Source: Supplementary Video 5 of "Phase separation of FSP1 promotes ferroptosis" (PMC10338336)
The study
The authors screened small molecules for inhibitors of human FSP1, a protein that protects cells from ferroptosis (cell death driven by lipid peroxidation), and ask how the compound icFSP1 acts on FSP1 in cells.

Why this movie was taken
It is a photobleaching (FRAP) assay on living Pfa1 cells (immortalised mouse fibroblasts), wild type for Gpx4 and stably overexpressing human FSP1 fused to EGFP and a Strep tag. Cells had been in 2.5 µM icFSP1 for 120 min. The greyscale signal is FSP1–EGFP, by confocal microscopy. Small rectangular areas containing bright EGFP spots were bleached at maximum laser power; one image was taken before bleaching, then images at minimum intervals (about 5 s). No clock is printed. Single panel with red and green boxes; the paper's matching figure enlarges the areas in red rectangles, but the meaning of the green box is not stated. Scale bar 5 µm.

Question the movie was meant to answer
After bleaching, what happens over time to the EGFP signal of the spots in the bleached area, compared with spots elsewhere?

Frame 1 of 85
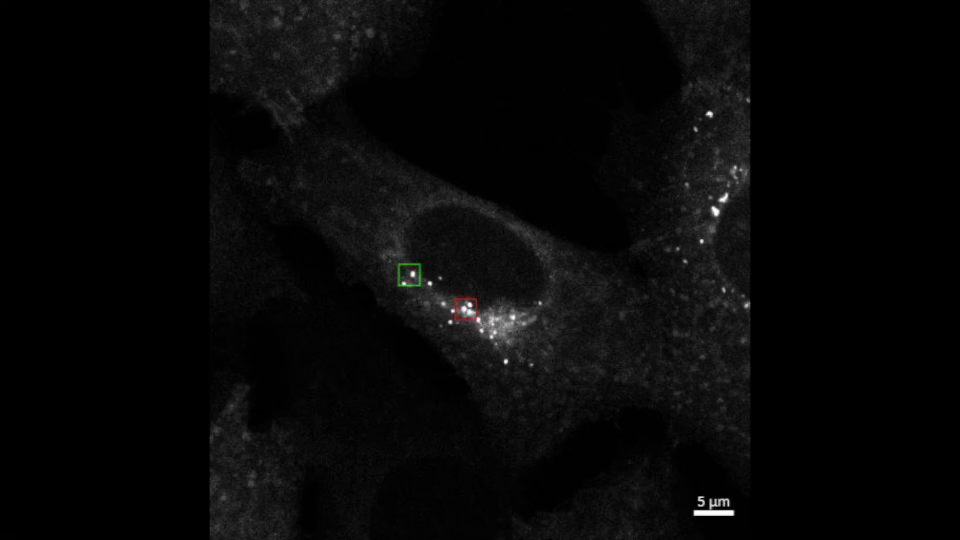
FSP1 is an oxidoreductase that normally works at membranes. Other work shows that its N-terminal myristoyl anchor holds it there while it uses NAD(P)H to regenerate ubiquinol and reduced vitamin K, which quench the lipid radicals that drive ferroptosis. EGFP at the C terminus would leave that anchor free. These fibroblasts also keep Gpx4, the other main defence, so they are not expected to be dying from the inhibitor alone.

After two hours in icFSP1, the central cell holds FSP1–EGFP in two forms: a dim pool through the cytoplasm and around the nucleus, and compact, mostly round spots, roughly half a micrometre or more across, beside one flank of the nucleus. Some spots lie in or around a brighter perinuclear patch, possibly Golgi or clustered ER membrane. The nuclear interior is largely excluded. A neighbouring cell also has spots, some irregular, so this is not peculiar to one cell.

The spots could be liquid-like condensates, solid aggregates or protein on vesicles or lipid droplets; shape alone cannot decide. Bleaching will ask whether their FSP1 exchanges with the surrounding pool. Spots in both boxes are still bright, consistent with the pre-bleach image, so this is the baseline.

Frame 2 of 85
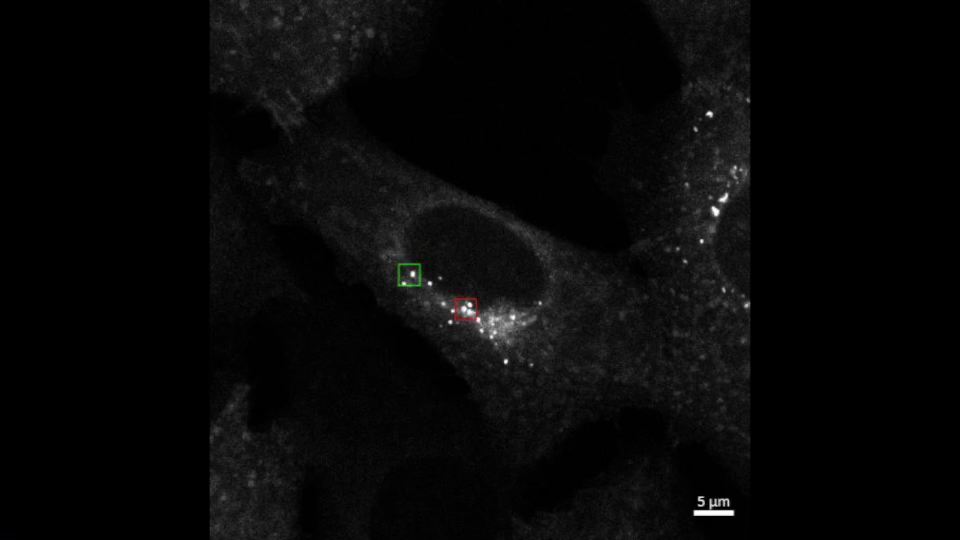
FSP1–EGFP has not visibly changed: the spots inside both boxes, those beside them and the perinuclear patch keep the same brightness and positions, so no bleaching has happened yet. Even the fine grain of the dim cytoplasmic pool looks the same. As only one image was taken before bleaching, this is probably that image held for a second movie frame, and the match should not be read as evidence that the spots are immobile or stable over 5 s. The baseline is still the one already described.

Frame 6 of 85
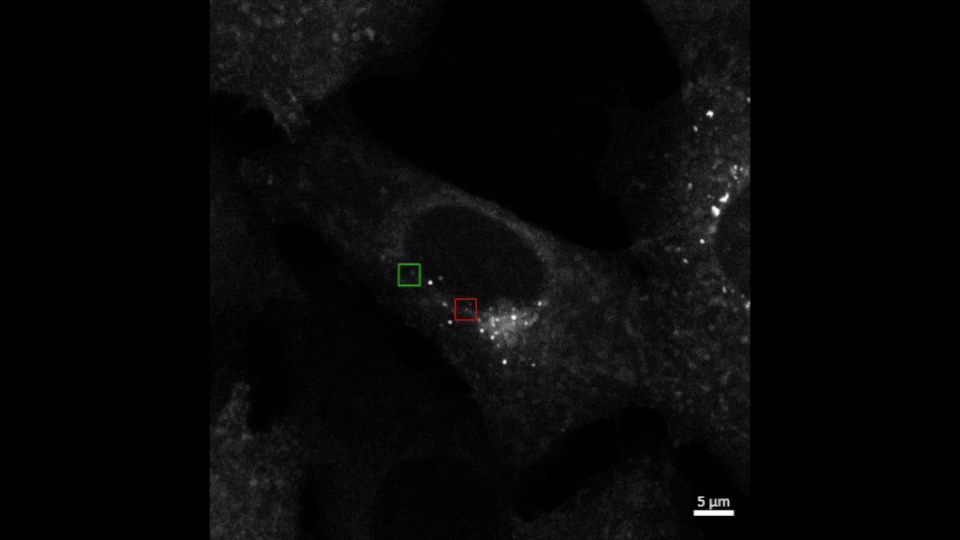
The laser has now destroyed EGFP fluorescence in both boxed areas, so the green box is not an unbleached control. The three large spots in one box and the two in the other fall almost to background in a single step, while most spots nearby, in the perinuclear patch and in the neighbouring cell stay bright. The FSP1 itself has probably not left: faint residues remain about where the largest spots sat, from incomplete bleaching or the first exchange with unbleached protein.

The diffuse FSP1–EGFP has dimmed far beyond the boxes. It falls by half along this flank of the nucleus and by about a third in the arm of the cell some 10 µm away, but not in the cytoplasm on the far side of the cell or in the neighbouring cells. Much of this pool is therefore mobile, and probably passed through the laser during bleaching. The whole cell loses about a fifth of its signal, so its bleached spots cannot be expected to regain their full brightness. Stray light probably adds to the loss close by, since spots at the margin of the red box have dimmed or vanished.

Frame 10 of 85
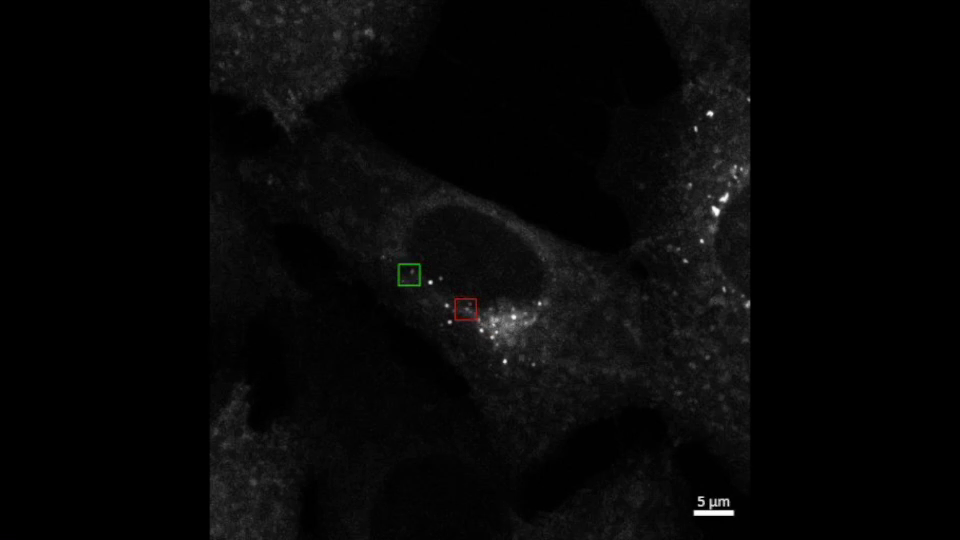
FSP1–EGFP is beginning to return to the bleached spots. In both boxes the faint residues have brightened where they were: the upper spot in the green box is clearer, with a second, dimmer one now visible below it, and at least two spots in the red box have strengthened. All remain far dimmer than before bleaching, so this is early, partial recovery.

Refilling at the same places suggests that the bleached bodies persisted and are taking up unbleached FSP1, probably from the dim cytoplasmic pool, while bleached molecules leave. The bright unbleached spots nearby show no obvious matching loss. This early exchange weakens the idea of fully solid aggregates but does not yet separate condensates from protein cycling on and off vesicles or droplets. Some EGFP returning from a reversible dark state could also contribute.

A spot just outside the red box has shifted slightly and become rounder and brighter, through either recovery from stray bleaching or a change in focus.

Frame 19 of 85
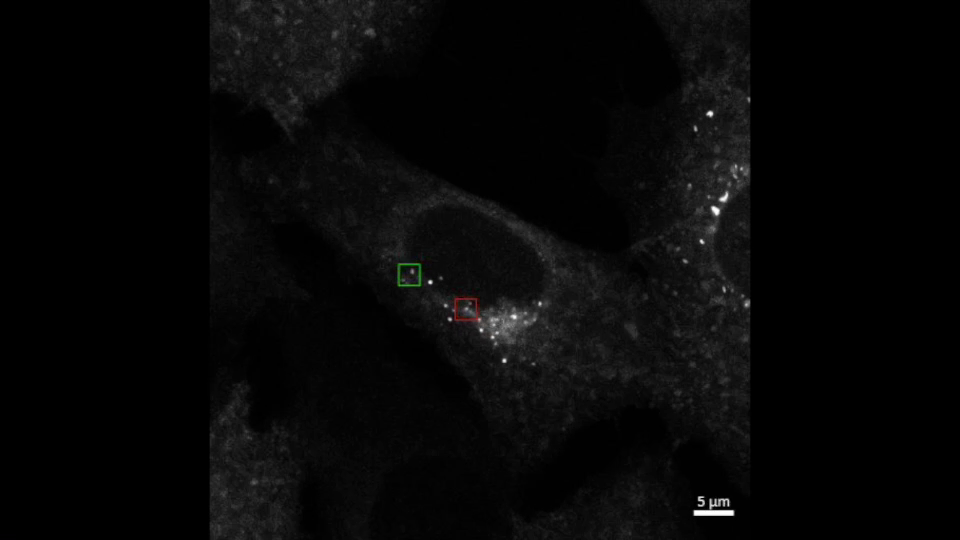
FSP1–EGFP keeps returning to the bleached bodies, gradually and unevenly. The upper spot in the green box is now distinctly brighter and its lower neighbour is easier to see. In the red box the central spot has gained more modestly, and the upper one has barely changed. All are still well short of their pre-bleach brightness and of the brightest unbleached spots.

The dim pool along this flank of the nucleus has also partly refilled around and between the boxes, so mobile FSP1 is arriving from the rest of the cell and could supply the spots. The continued rise makes quick dark-state recovery of EGFP an unlikely sole cause. Spots that refill more slowly may hold FSP1 more tightly or be drifting out of focus.

One unbleached spot beside the red box has moved a few tenths of a micrometre, while the refilling spots stay nearly in place. Brightening therefore looks like molecular exchange, not the arrival of whole bright spots.

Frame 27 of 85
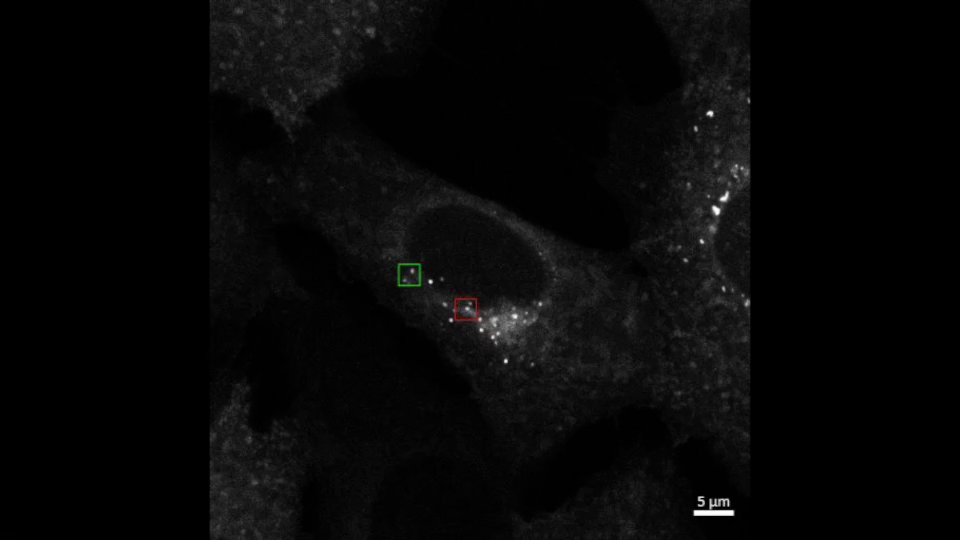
FSP1–EGFP continues to enter the bleached bodies, and the central spot in the red box, which had lagged, now shows the clearest gain. It is compact and round, and approaches the dimmer unbleached spots nearby. In the green box the upper spot has brightened and rounded to about half its starting brightness, and its lower partner is more distinct. The upper spot in the red box has also risen, but only to about a third, so recovery remains uneven and incomplete.

Because the laser bleached these small bodies whole, their new signal must come from outside. Recovery therefore reports FSP1 crossing between spot and cytoplasm, not just mixing within the spot. It is taking tens of seconds, but the depleted cytoplasm around the boxes is refilling on a similar timescale. Slow supply from the rest of the cell could therefore set the pace as much as binding and release at the spots; in condensates generally, either step can be limiting [PMC13645380]. Reversible membrane attachment would fit as well.

Two unbleached spots beside the red box have moved about 0.2 µm in roughly opposite directions, so they move independently. They show no clear sign of fusing with the refilling ones.

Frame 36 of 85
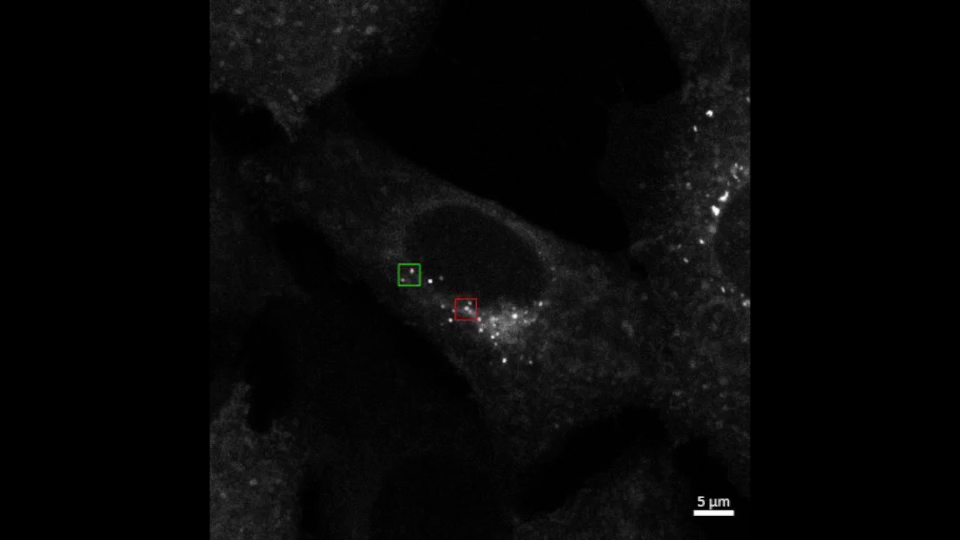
FSP1–EGFP in the red box is now resolved in three bodies. A small third spot stands out about half a micrometre from the central one, where there was only haze before, and the upper spot, long the laggard, is slightly clearer. The newcomer sits where the third large body lay before bleaching, so it is probably that body refilling. A spot moving into focus or budding from its neighbour is less likely.

The spots that led the recovery have gained only slightly: the central one and the upper one in the green box are still near 60% of their starting brightness, below the brightest unbleached spots. Exchange may be slowing as bleached and unbleached FSP1 mix, or some FSP1 may be held more tightly.

The lower spot in the green box has become more compact and shifted about 0.2 µm, so the refilled bodies are also mobile. An unbleached spot beside the red box moved about 0.3 µm and dimmed, probably through a focus change, since most other unbleached spots stayed bright.

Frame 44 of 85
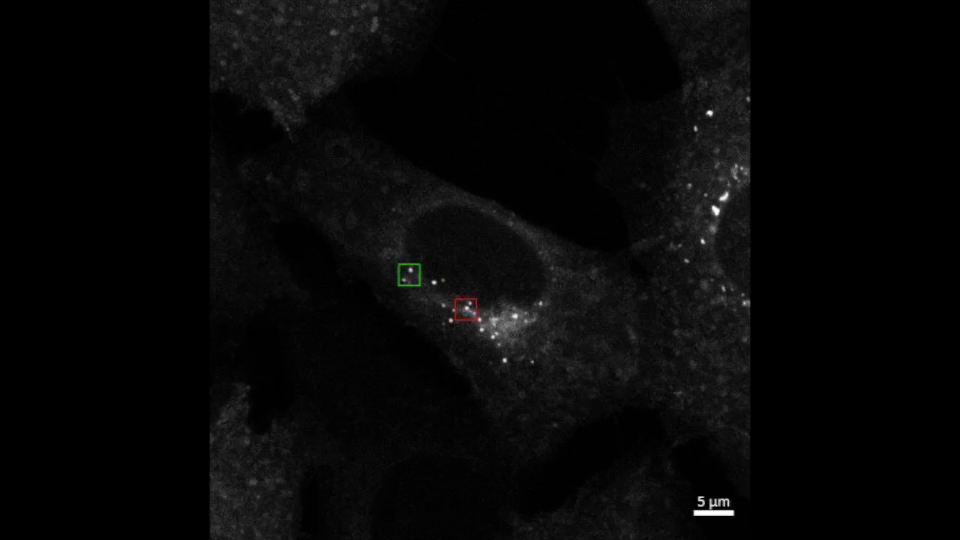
FSP1–EGFP is still entering the bleached bodies, and now at much the same pace in all of them. The two green-box spots and the upper and central red-box spots each gain about 5–7% of their starting brightness, so the upper red-box spot is rounder and clearer but remains behind the others, near half. Its FSP1 is probably exchanging slowly, not locked in place, though a small focus change could help. All remain below the brightest unbleached spots.

The third red-box spot, if it is the same body, has moved about 0.6 µm, doubling its distance from the central spot. The two are therefore separate bodies.

Unbleached bodies are moving too: the bright spot between the boxes has travelled about 0.5 µm along the nuclear flank, closing on its dimmer partner without touching it. Such short moves could be cytoplasmic jostling or brief transport. No fusion is visible, so liquid behaviour rests on exchange alone.

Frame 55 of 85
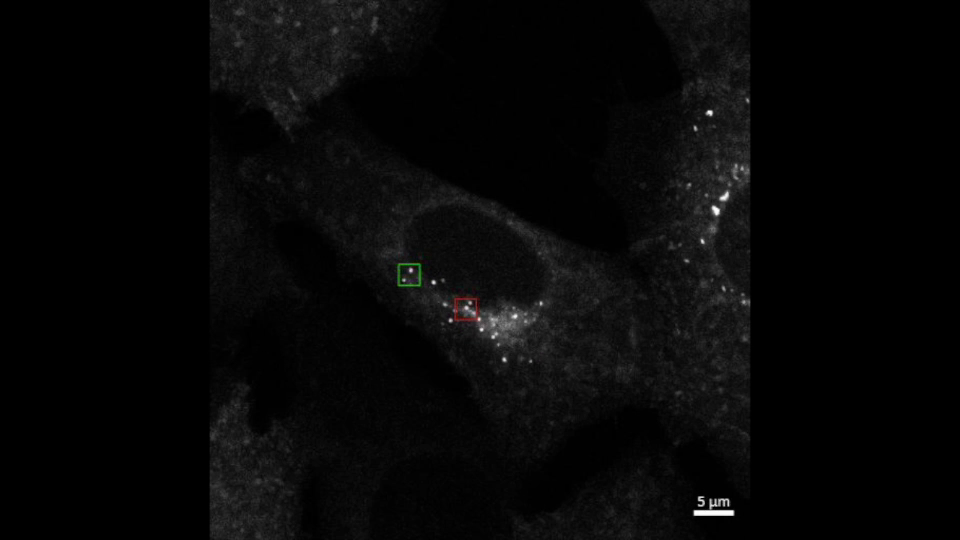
FSP1–EGFP is now rising only slowly in the bleached bodies, as expected when unbleached molecules approach balance with those already inside. The gain is clearest in the two spots of the green box, the lower one now compact and round. The three red-box bodies hold their positions with little further gain. The upper red-box body is still near half of its starting brightness, while the leaders are near 70%, so it has not caught up. The cytoplasm around the boxes has also returned to only about 70% of its level before bleaching. The leaders may therefore be close to all the fluorescent FSP1 this depleted pool can supply, and their shortfall does not by itself show an immobile fraction.

Exchange does not show that every body is a simple liquid. Two unbleached spots below the red box, about half a micrometre apart, stay separate, though they may never touch. In the neighbouring cell, large irregular bodies keep their angular outlines instead of rounding up. Those could be clusters, membrane-bound protein or stiffer assemblies, and they were not bleached, so their exchange is untested.

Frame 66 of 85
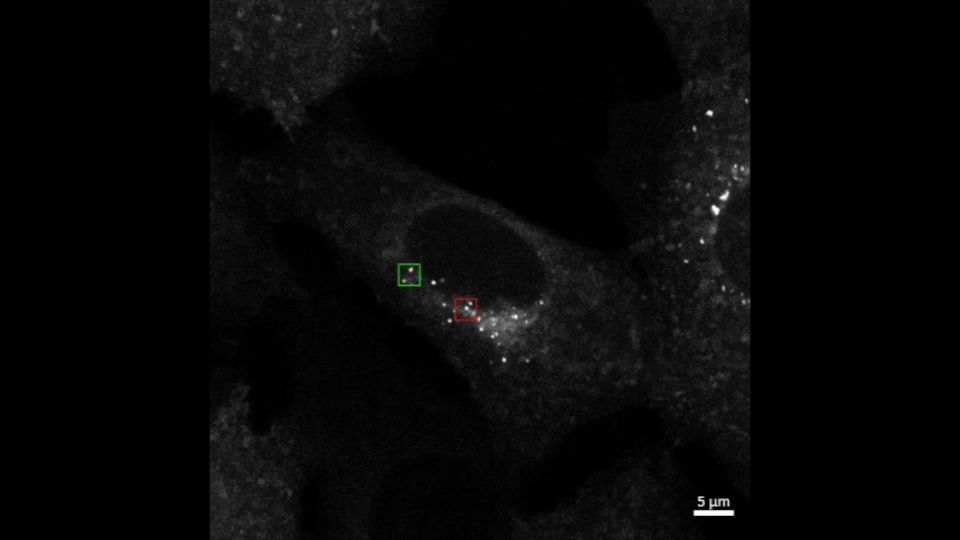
FSP1–EGFP in the bleached bodies shows little net gain over this interval. The red-box bodies and the lower green-box body are nearly steady, and the upper green-box body dips slightly, probably through a small focus change. Near balance, exchange can go on unseen, because swapping like for like is invisible. The leading bodies hold about two-thirds of their starting brightness, close to the cytoplasm around them; the upper red-box body, near half, exchanges more slowly or holds some FSP1 more tightly.

The source of the returning protein is now clear. Since bleaching, the perinuclear patch and the cytoplasm on the far side of the nucleus have each lost about a tenth of their signal, while the cell's total has stayed constant and the neighbouring cells have not dimmed. Fluorescent FSP1 is therefore moving from the unbleached side of the cell to the bleached side, and neither imaging loss, new synthesis nor EGFP dark-state recovery explains the return.

The pair below the red box is still about half a micrometre apart and unfused, while a dimmer spot at the far end of the cluster has moved about 0.4 µm. The neighbour's angular bodies keep their shape, so they still show no liquid-like rounding.

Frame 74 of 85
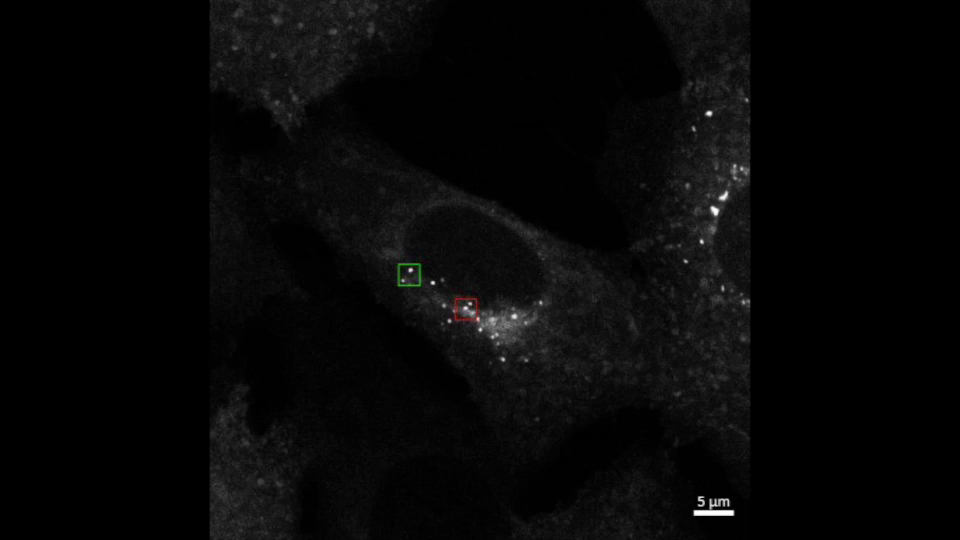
FSP1–EGFP is still accumulating in the bleached bodies, so recovery has slowed without reaching a firm plateau. The red box as a whole brightens by about a tenth, with the central body now near three-quarters of its starting level and the upper one a little above half. The upper green-box body is rounder and brighter again, which supports a brief focus change, not loss of FSP1, as the cause of its earlier dip. Unbleached bodies nearby did not brighten together, so the gain is not simply a change of focus across the cell. The third red-box body gains slightly, but it overlaps haze and is hard to measure alone. The refilled bodies remain discrete while probably still swapping FSP1 with the cytoplasm.

Several spots have shifted by 0.1 µm or less the same way, so this is mostly cell or stage drift rather than independent transport. Within the perinuclear patch, a bright unbleached body and its dim close neighbour now appear as one slightly larger, rounder spot. That could be coalescence, but they were near the resolution limit and may simply overlap. The resolved pair below the red box remains separate, and the neighbour's bodies remain irregular, so liquid-like fusion is still unproven.

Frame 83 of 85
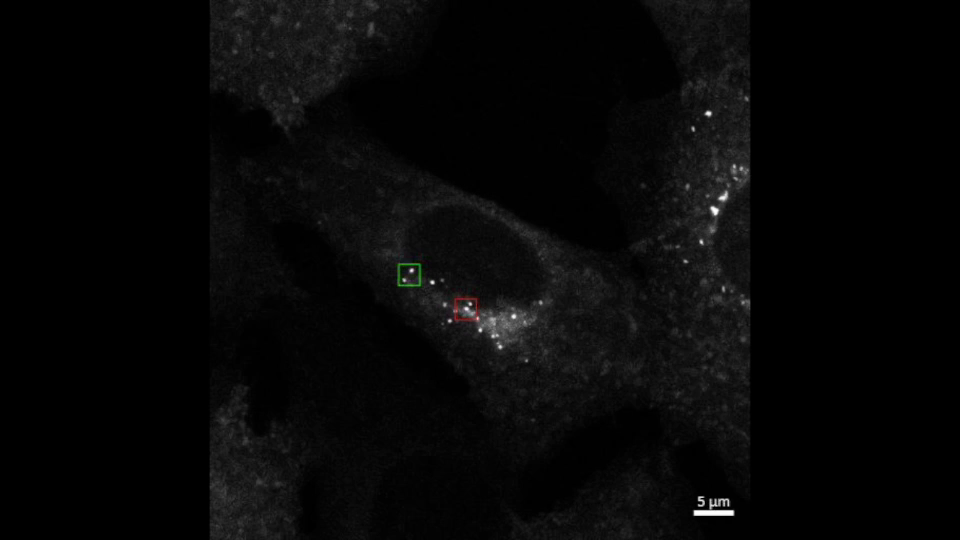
FSP1–EGFP in the bleached bodies is close to level, except for the lower green-box body, which still gains and now reaches about three-quarters of its starting brightness. The upper green-box and central red-box bodies are near the same mark, the upper red-box body is still little above half, and the third is diffuse. This supports exchange between these bodies and the surrounding pool, but does not by itself identify them as liquid condensates.

The main change is among unbleached bodies. A bright spot below the perinuclear patch elongates and then disappears, and in the next image a similarly bright one stands about 1.8 µm away, at the patch's lower edge. In between, a faint streak lies in the gap. One body has probably moved toward the nucleus within about 10 s, at roughly 0.2 µm/s or faster, a speed that motor-driven transport could give. Two bodies crossing the plane could look the same, so disappearance need not mean dissolution.

The possible coalescence in the patch has not reversed, but the spot is now compact and no larger, so its dim partner may simply have left focus. The pair below the red box remains unfused.

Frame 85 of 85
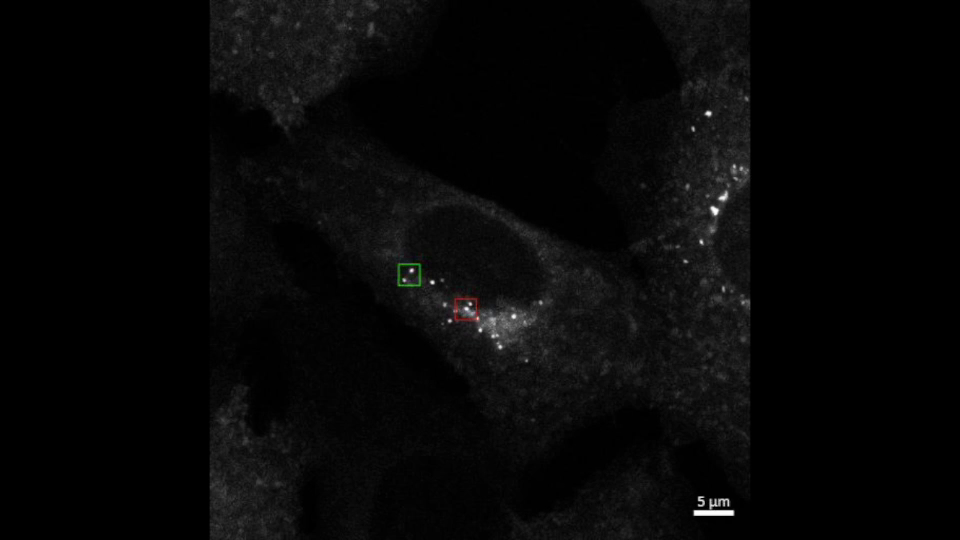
FSP1–EGFP shows no visible change in this last interval: the refilled bodies, unbleached spots and even the grain of the dim cytoplasmic pool match the previous frame. This is probably one held image, as at the start, so it adds no evidence for a stable plateau or for immobile bodies.

The movie therefore ends with the bleached bodies again rich in fluorescent FSP1. After near-complete loss, three of the four clearly measurable bodies stand at about three-quarters of their starting brightness and one at little above half. As the whole cell lost about a fifth of its fluorescence to the laser, four-fifths is roughly the most that full mixing would give. Most FSP1 in the leading bodies therefore appears to exchange with the surrounding pool, which argues against fully locked, solid aggregates; the slowest body could hold an immobile part. That is what condensates would do, but reversible attachment to vesicles or droplets could look similar, and no fusion was clearly seen. Whether gathering FSP1 this way weakens its protection at membranes is not tested here.

